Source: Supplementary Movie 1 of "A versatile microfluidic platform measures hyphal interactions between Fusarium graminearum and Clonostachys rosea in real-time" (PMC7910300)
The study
The authors built a device of PDMS bonded to a glass-bottomed dish, in which two fungi grow from agar plugs at opposite ends into shared microchannels, so that their hyphae can be filmed and measured. They test several fungal pairings, with the channels either filled with nutrient broth or left unfilled.

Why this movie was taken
It belongs to the unfilled, nutrient-deficient condition. No broth was put in the channels; water was added only around the edge of the closed dish to keep the air humid. The pair is Trichoderma rossicum NEU135 (no fluorescent tag, seen by phase contrast only) and Fusarium graminearum PH1-dsRed (constitutive dsRed, red). Each frame is a phase contrast and fluorescence overlay, one every 2 h for 26 h, at 25 °C; the printed clock is hh:mm. The channel is 10 µm deep, a row of diamond segments (each 490 × 430 µm) joined by 20 µm openings. Scale bar length not stated. The text does not say which side each fungus enters from.

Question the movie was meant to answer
How do the hyphae and the space around them in an initially unfilled channel change over time?

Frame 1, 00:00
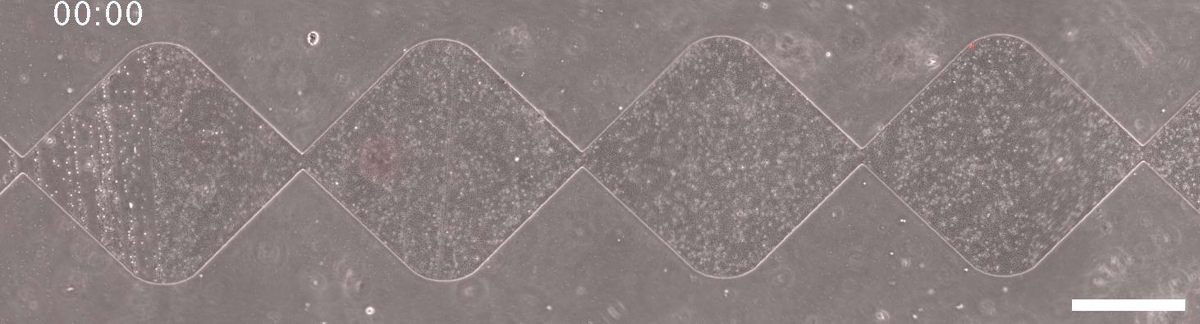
Two filamentous fungi, Trichoderma rossicum and dsRed-expressing Fusarium graminearum, are growing from agar plugs toward a shared row of chambers that contains no broth. A hypha is a walled tube that extends at its tip: vesicles deliver membrane and wall-building enzymes to the apex, and turgor, maintained by taking up water osmotically, helps drive the softened wall forward. In other fungi, cytoplasm and nutrients are known to move from the fed colony to its advancing tips, so a mycelium can cross ground that offers no food. Here any hypha that enters will probably depend on such supply from its plug, and on whatever water it can carry or find. The experiment tests how the fungi colonise this space, and whether they change it as they do.

At the start the chambers are unoccupied: no hypha crosses any diamond or opening, and no dsRed-filled filament is present. The faint diffuse red patch has no hyphal form. Fine speckles stop at the chamber walls and fill every diamond, with coarser, partly aligned ones in one end chamber. They are probably water condensed from humid air onto the channel surfaces, which would make this an air space with scattered droplets, though phase contrast alone cannot exclude surface residue.

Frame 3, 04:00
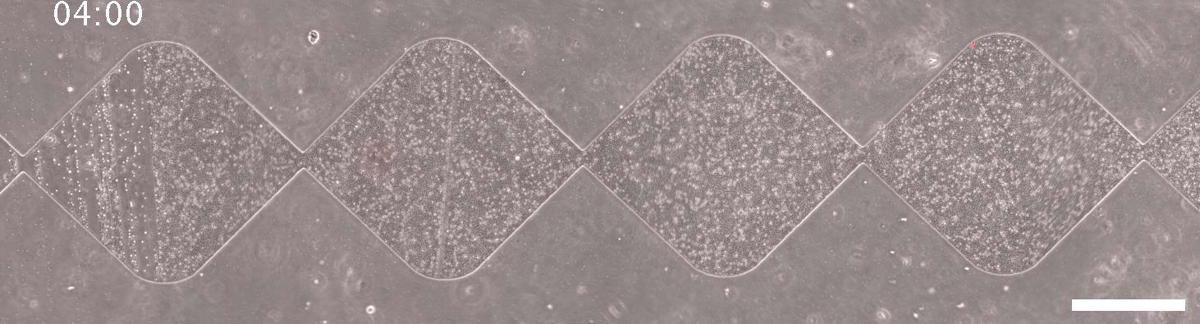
Neither fungus has reached these chambers by 4 h, so what is changing is the space itself, which seems to be gaining moisture before any hypha arrives. The speckles keep their positions in every diamond but become brighter and more distinct: their contrast rises by about 40% in the two middle chambers, about 35% in the end chamber away from the aligned rows and about 25% in the chamber with the rows, with most of the change in the first two hours. Fixed spots that strengthen in place fit small droplets growing as vapour condenses on them. Debris outside the channel keeps almost the same contrast, so a focus shift is unlikely to explain this, although residue taking up water could look similar.

The vapour probably comes from the water around the dish edge and from the moist agar plugs. No hypha is near enough to have released fluid here, but vapour or volatiles from a colony out of view cannot be excluded. The small dsRed-channel spot on one chamber wall neither extends nor moves, so it is not evidence of a growing Fusarium hypha.

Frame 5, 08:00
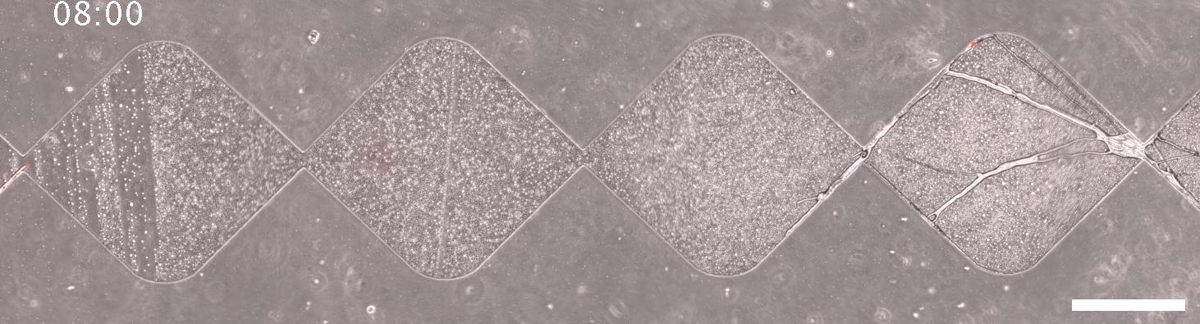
Trichoderma has now colonised the end chamber and pushed into the next, while Fusarium is only arriving at the opposite end. Untagged hyphae, so Trichoderma, had just come through the opening at 6 h. By 8 h they have crossed and branched, and the leaders, after meeting the side walls, have followed them through the next opening. Along that bent route the leading hyphae covered about 620–700 µm in 2 h, or 5–6 µm/min, without broth, so the plug colony probably supplies the tips. The dsRed filament at the far opening is Fusarium's first hypha here.

The space changes with them. Broad, smooth-edged bands flank several hyphae, pool where they converge at the opening and flare where one meets a wall, as a liquid film held by surface tension would. The hyphae may exude this fluid, wick it from the plug or gather droplets; thinner hyphae lack obvious bands.

Droplets become finer and denser mainly on Trichoderma's side: in the end chamber already by 6 h, ahead of the hyphae, and in the next chamber by 8 h, when hyphae line only the wall beside its opening. Vapour or volatiles from the fungus or its plug may therefore act ahead of the tips, though nothing here measures them.

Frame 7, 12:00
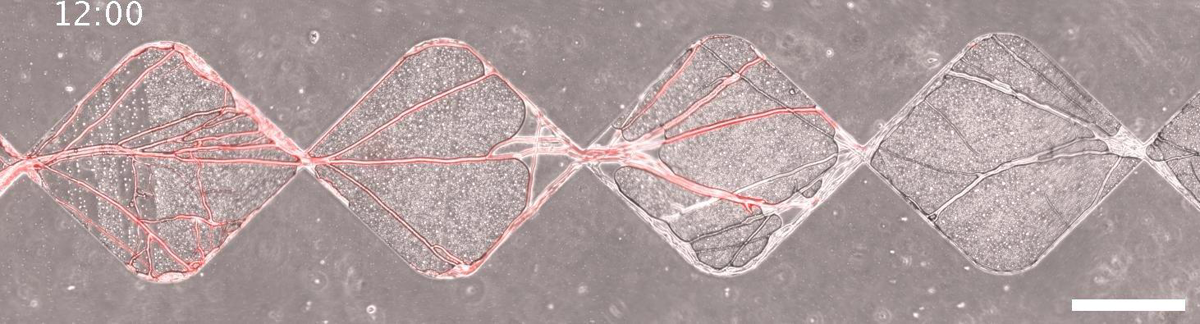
Fusarium has overtaken the space in a rapid advance and now shares chambers with Trichoderma. Its dsRed hyphae crossed the first chamber and most of the second by 10 h, at about 7 µm/min. By 12 h they had passed through the central opening and fanned across the third chamber, the leader nearing its far end at 5 µm/min or more, so contact with Trichoderma has not stopped them. Behind the leaders, side branches fill in Fusarium's first chamber, while Trichoderma adds little in its own end chamber.

Liquid reached the central opening before Fusarium did. At 10 h Trichoderma's wall-following hyphae had just arrived there, and a droplet-free plug edged by menisci already filled the opening and the adjoining corner of the second chamber, with the nearest dsRed tip still short of it. Contact was therefore not needed to start this pool. By 12 h it is the largest in the channel: dsRed hyphae run through it and curved menisci span hyphae and walls, bounding droplet-speckled air. Films also thicken along walls lined with either fungus. Surface tension probably holds fluid in these corners; exudation, swept-up droplets or wicking could supply it.

Droplets also become finer in the second chamber as Fusarium enters, so this is not peculiar to Trichoderma's side.

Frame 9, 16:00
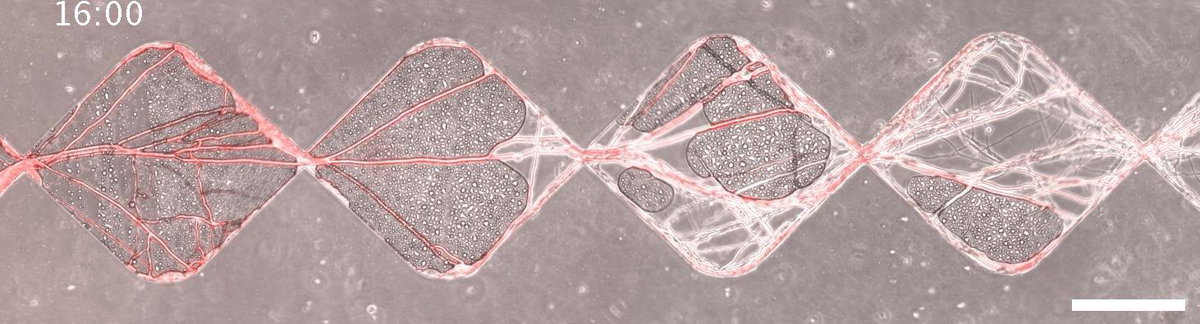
The shared chambers are flooding as hyphae multiply in them, turning an air space crossed by wet threads into mostly liquid with trapped air. By 14 h liquid fills the lower third chamber and about half of Trichoderma's end chamber; by 16 h that end chamber keeps one air pocket. A dsRed hypha that crossed it by 14 h forms one edge of this pocket, so hyphae probably pin the menisci and partition the air. Fusarium now reaches the last opening, and both fungi have many more hyphae in the liquid. Whether they bring the liquid or branch because of it is unresolved at 2 h spacing.

Fusarium's own two chambers, though well colonised, barely flood, so hyphal presence alone is insufficient. Trichoderma exudate, secretion prompted by contact, or wicking from its plug could explain the difference. Droplets in remaining air coarsen, especially by 16 h, reversing the earlier fineness; condensation and merging probably contribute, but cannot alone explain such local flooding.

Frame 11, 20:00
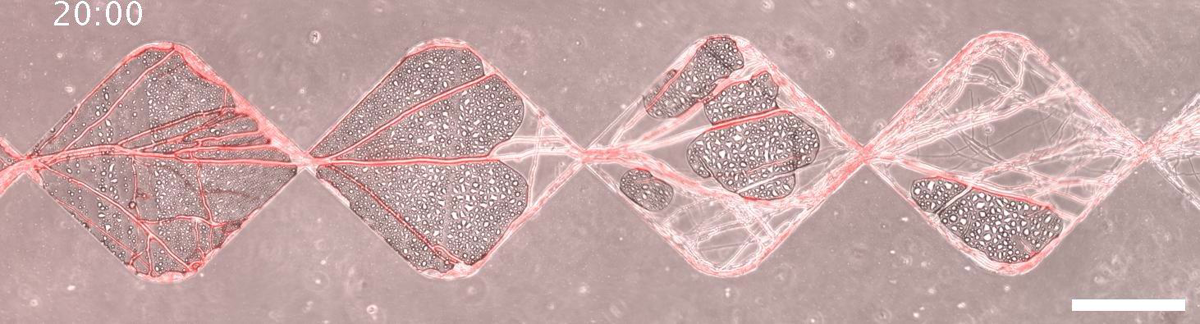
The flooding has nearly stalled and the two fungi are now thickening an established network, not exploring. The main hyphae keep their routes and no new leader crosses the remaining air. dsRed-labelled hyphae line more of the walls in Trichoderma's end chamber and the upper third chamber, though the overall red background also rises, so brightness alone overstates Fusarium's growth.

Menisci hardly move until 18 h. By 20 h the third chamber's pockets have rounded and lost their narrow tails and the strip along the hypha-lined wall, while the end-chamber pocket and the second chamber's liquid front barely shift. Liquid thus still advances where hyphae crowd a wall, probably drawn into corners by capillarity as air escapes through gas-permeable PDMS or dissolves.

Droplets enlarge and become angular, mostly by 18 h, even beyond the pools, consistent with condensation and merging on pinned edges. They stay finer in Fusarium's first chamber, so conditions remain uneven. Slower flooding despite persistent hyphae suggests that fluid supply has fallen or that trapped air resists it.

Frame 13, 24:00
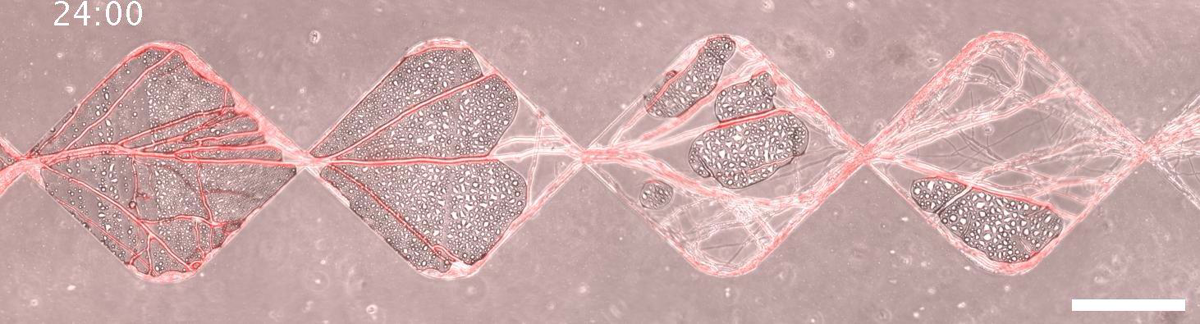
The fungi are now mainly maintaining and reinforcing their network, and the liquid makes one last clear advance before almost stopping. Main hyphae keep their routes. At the opening on Trichoderma's side, the dsRed-labelled strands become denser by 22 h, continuing along one wall of the chamber beyond while the opposite wall's hyphae stay largely unlabelled. That difference cannot come from rising background alone, so Fusarium probably extends or thickens alongside Trichoderma there, using an established path; no further densening is clear by 24 h.

Flooding is confined mostly to the third chamber and almost entirely to the first two hours, when its air falls from roughly 40% to 31% of the chamber. Its smallest rounded pocket withdraws to a round remnant, the largest loses a lobe beside a Fusarium bundle, and the uppermost narrows. From 22 to 24 h only one end of the middle pocket clearly recedes. The end-chamber pocket and the second chamber's front hardly move, and the droplets barely change. Trapped air probably leaves by dissolving or through the PDMS as liquid fills behind it. Hyphae may pin the remaining menisci; fresh exudation is possible but not required.

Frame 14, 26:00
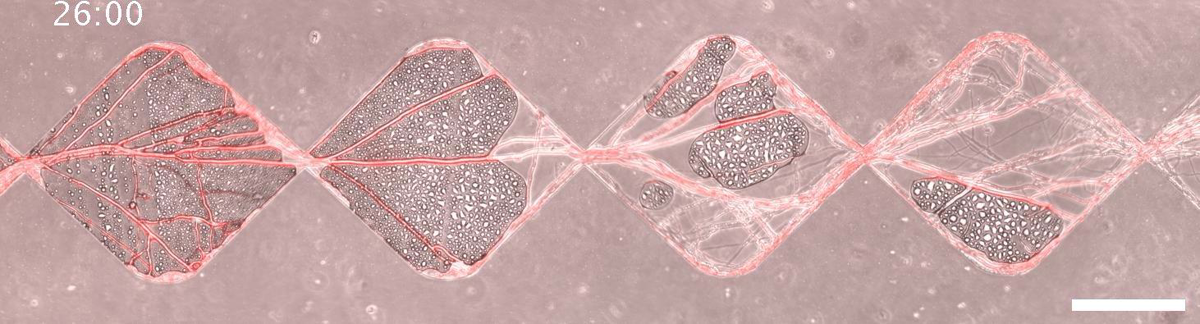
Both fungi and the liquid between them have essentially settled: no new leader or branch is evident, and the main hyphae keep their routes. The fluid fronts in the second and end chambers hold their positions, and the third chamber keeps all its air pockets, even the small round remnant, at unchanged size. The remaining air still fills nearly a third of that chamber and about a fifth of the end chamber, so settling is not complete flooding. The menisci are probably pinned on hyphae and walls, with little pressure now driving air out.

Individual droplets in the second chamber keep their shapes and neighbours, so condensation and evaporation are probably close to balance in nearly saturated air. Fusarium's dsRed-labelled hyphae remain continuous beside Trichoderma, with no visible collapse; dsRed is long-lived, however, so this does not prove that they are still active.

Most lasting flooding followed dense growth on Trichoderma's side and in the shared chamber, while Fusarium's first chamber stayed mostly air-filled. Hyphae thus probably reshape this space by guiding and holding liquid, but whether they exude it or wick it from the plugs remains open.

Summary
Two mycelia colonised a space without broth, probably provisioned by their plug colonies, and the space became wetter as they did so. Until 4 h no hyphae were present, and speckles that were probably condensed droplets became more distinct. Untagged Trichoderma entered its end chamber by 6 h and reached the next by 8 h, at about 5–6 µm/min along its route, with liquid-like films along several hyphae. Fusarium, first seen at 8 h, advanced at about 7 µm/min by 10 h. By then a liquid plug already filled the central opening that Trichoderma had just reached; Fusarium passed through it and shared the third chamber by 12 h. From 12 to 16 h hyphae multiplied while liquid flooded much of the third and end chambers, cutting the end chamber's air to about 54% at 14 h and 20% at 16 h. After 16 h the main routes stayed fixed and dsRed-labelled strands thickened along walls and openings. The third chamber's air shrank mainly between 18 and 22 h, from nearly half of the chamber to under a third. From 22 to 26 h hyphae and liquid had nearly settled. Surface tension probably holds the liquid against hyphae and walls, but its source remains unknown.

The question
The movie answers this partly. It shows clearly that both fungi cross an unfilled channel, first as a few leaders (08:00) and then as a network (16:00), which later keeps its routes (20:00, 26:00). It also shows the space changing from droplet-speckled air (00:00) to films beside hyphae (08:00), a liquid plug at the central opening (10:00), then extensive liquid enclosing air pockets (16:00), which shrink and round up by 22:00 and then persist. Flooding is uneven: Fusarium's first chamber remains mostly air despite many hyphae. The movie cannot show whether hyphae exude the fluid, wick it from the plugs or gather condensation, because it has no fluid tracer and no fungus-free or single-species control. The control matters: in a similar device, coating the glass floor with PDMS kept liquid out in the absence of hyphae and reduced condensation (PMC13637486), so an uncoated floor may take in some water by itself.

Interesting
First, flooding was greatest on Trichoderma's side and where the fungi met, and slight in Fusarium's colonised first chamber. The central pool began before Fusarium arrived, so contact was not needed to start it, though it may have added to later flooding. Trichoderma exudation or wetter plug wicking could explain the pattern; other mycelia redistribute liquid by a mechanism that is still unclear (PMC13637486). I am confident of the pattern in this channel, but not of its cause. Single-species channels, swapped entry sides and a dye in one plug would separate these.

Second, dsRed-labelled Fusarium continued through openings and along walls already occupied by Trichoderma, with no visible collapse. It may follow wet paths, or the walls may simply guide it. I am fairly sure of the shared routes, but not of attraction or tolerance. Pre-wetted tracks without Trichoderma, plus viability dyes, would test this.

Third, droplets became finer partly before hyphae arrived, then coarsened by 16–20 h. Changing humidity, volatile compounds or surface-active fungal products could contribute. The size change is clear, but a fungal cause is speculative. Faster imaging of fungus-free channels, with and without plugs, would test it.

